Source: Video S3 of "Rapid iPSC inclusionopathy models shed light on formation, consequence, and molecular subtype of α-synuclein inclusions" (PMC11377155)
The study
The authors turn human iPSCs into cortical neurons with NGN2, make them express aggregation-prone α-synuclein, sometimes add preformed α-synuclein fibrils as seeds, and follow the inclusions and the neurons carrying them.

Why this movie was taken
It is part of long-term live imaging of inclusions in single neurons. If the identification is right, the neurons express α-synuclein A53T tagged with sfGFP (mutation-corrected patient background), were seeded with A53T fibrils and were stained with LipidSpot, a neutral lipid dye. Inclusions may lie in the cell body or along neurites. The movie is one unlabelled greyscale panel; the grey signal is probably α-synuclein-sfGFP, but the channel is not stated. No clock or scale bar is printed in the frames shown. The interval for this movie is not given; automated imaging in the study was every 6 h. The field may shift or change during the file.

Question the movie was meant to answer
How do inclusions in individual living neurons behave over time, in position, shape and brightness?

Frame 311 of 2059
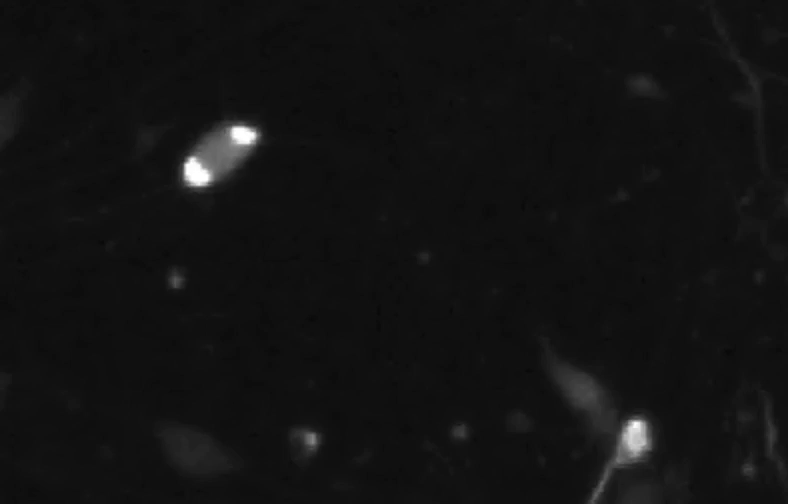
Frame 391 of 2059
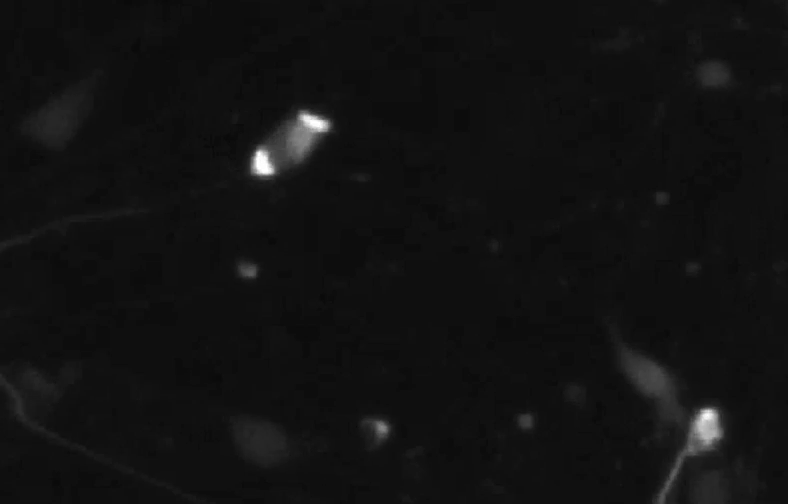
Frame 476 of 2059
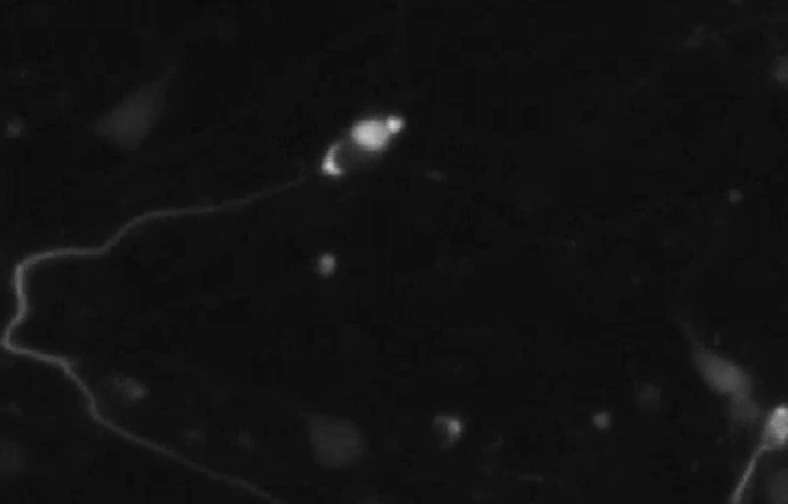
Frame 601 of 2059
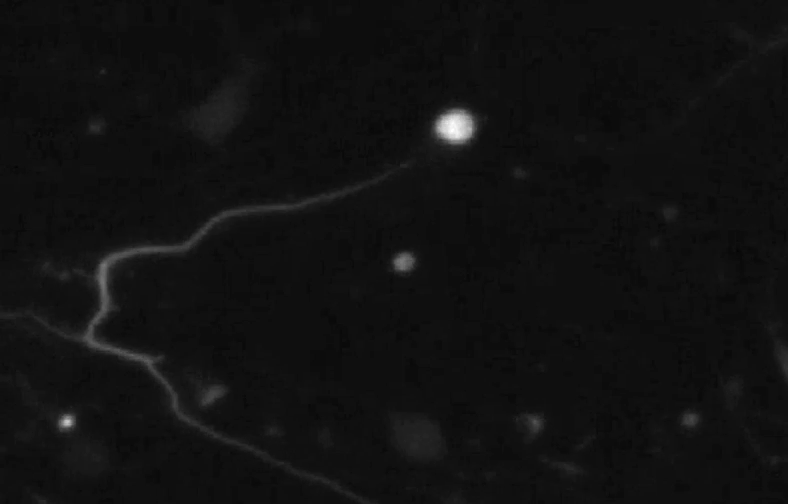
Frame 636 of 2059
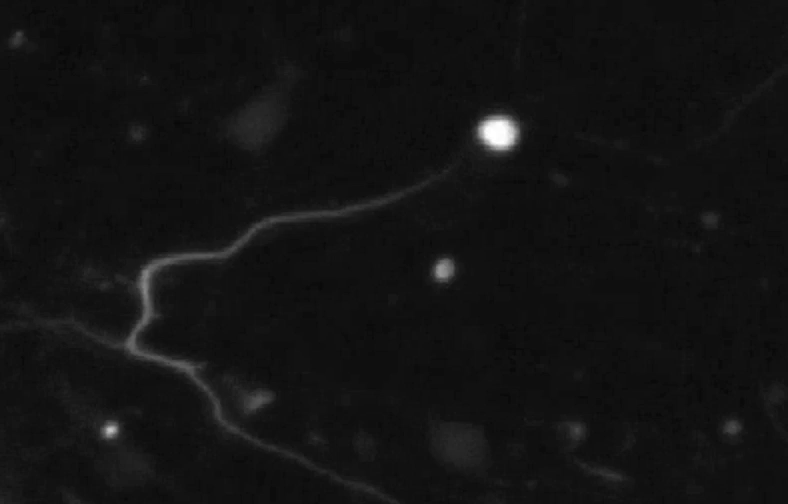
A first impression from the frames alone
Two dense inclusions at opposite poles shrink away in place and in parallel as one compact body forms. Seen: both deposits are near saturation at frame 391, smaller at 468, a thin crescent and a bud at 476, specks at 526–585, and gone by about 601. They stay missing when the field brightens at 636. Neither slides into the new body. Inference: because the losses are at opposite poles but simultaneous, a cell-wide change (pH, energy, proteolysis, membrane rupture) fits better than local clearance of each aggregate. Dense α-synuclein deposits are usually thought of as durable, so these may have been loosely held, membrane-rich clusters. Alternatively, only the sfGFP signal was lost while the aggregate remained.

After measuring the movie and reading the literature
Two synuclein clumps fade as one body grows
In one neuron (1 of 1), two bright α-synuclein clumps at opposite ends of the cell body fade over about six time points while a neurite lights up towards the cell and one compact body appears; the paper already shows this cell before and after, and why the clumps vanish is untested.

What cannot be decided comes first. No test here shows exchange with the soluble pool, cell viability or depth, and the contact test I could run came out partly against my first reading.

One neuron (1 of 1) begins with two saturated α-synuclein deposits capping its soma and ends with one compact round body. The file holds about 50 real images, each repeated about 40 times, so the reported interval is some six steps. After registration, the lower-left deposit falls from at least 136k flux units to 3k between time points 5 and 13. It drifts to the outer end of the soma, away from the new body, with no dense bridge to it. The upper-right deposit shrinks over the same steps, but the body forms against it and then covers its site. In-place loss is thus secure for one deposit of two. A neighbour dims by about 40%, too little to explain the loss while the neurite brightens.

Meanwhile diffuse soma signal falls from 163 to 27 grey levels, part of it shared dimming, and the neurite brightens from far to near. About half of the lower-left deposit's saturated area is lost before the neurite beside the soma rises above its earlier level. From time points 9-11, however, the neurite runs up to the remnant, so late absorption into the neurite inclusion is plausible.

I favour, at about 45%, loose lipid-associated deposits losing protein through the soluble pool to growing fibrillar material. Fusion or absorption, the paper's reading, is about 30%. The first reader's cell-wide crisis is about 13%: Fig S6B does show a two-inclusion neuron losing both deposits at death, but that cell turns even and vanishes, while here the body and neurite stay bright. Cause is inferred in every case. Total signal is not conserved, and saturation prevents closing the balance.

The event is already published. Fig 5B shows this cell, with two LipidSpot-positive deposits becoming one LipidSpot-negative body as a neurite inclusion elongates. The text calls it dispersal and fusion, Fig 5G counts 121 converters, and Figs 4J and S5D show that seeding lowers lipid-rich inclusions across the culture. The first reader's guess of membrane-rich clusters is therefore right and known. Only the intermediate kinetics of one cell remain as new. The other three movies cannot test repetition, and the interval, 6 h or about a day, is unresolved.

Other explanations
1. Fusion or absorption, the paper's reading, about 30%. For: the upper-right deposit abuts and is covered by the body; the lower-left remnant drifts towards and touches the arriving neurite at t9-t11. Against: lower-left shrinkage begins before visible neurite arrival, and there is no dense bridge to the body.

2. Cell-wide crisis or death, the first reader's preference, about 13%. For: losses run in parallel; Fig S6B shows one two-inclusion neuron whose deposits vanish within about one frame into an even soma that is then called dead and disappears. Against: here the loss takes about six steps, diffuse signal falls and does not become even, the compact body and neurite stay bright to the end of the movie, and a soma outline remains. No death dye.

3. Proteasome or autophagy clearance of both, about 5%: not excluded, compatible with the non-conserved total.

4. sfGFP lost while aggregate stays, about 4%: LipidSpot also leaves those sites in Fig 5B, but no pS129 stain for this cell.

5. Focus, dimming, scaling or repeats alone, about 3%: neighbour falls ~40%, neurite rises.

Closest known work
Nearest: PMC11377155 (opened by passages plus Figs 4, 5, S5-S7): same cell, same start and end, already called dispersal/fusion; seeding reduces lipid-rich inclusions. Left as new: only the intermediate kinetics of this one cell and an untested pool-transfer reading.

PMC13353426 (opened, keyword passages): seeded neuritic and somatic inclusions in iPSC dopaminergic neurons; untagged; passages seen show no live loss of lipid-rich inclusions.

PMC9736441 (opened, keyword passages): in vivo tracking of Syn-GFP inclusions, some nuclear shapes precede death within 14 days; not exchange between inclusion types.

Openings only: PMC7432784, PMC9294123 (lipid-rich αS inclusions and SCD inhibition); PMC12060974, PMC10533390 (condensates versus fibrils in vitro, other proteins).

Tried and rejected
Rejected: repeated frames as evidence (one image per hold used); drift (registered); dimming or focus alone; lower-left deposit sliding into the body. Withdrawn from my first version: 'the far pole dissolves without contact' as a general claim, because the neurite reaches it at t9-t11; 'diffuse loss comes first', because t5 is a bright frame and the neighbour dims too. Abandoned: mass balance (saturation, neurite partly out of view at t6-t9). Unsuitable as replicates: MMC7, MMC8, MMC10.

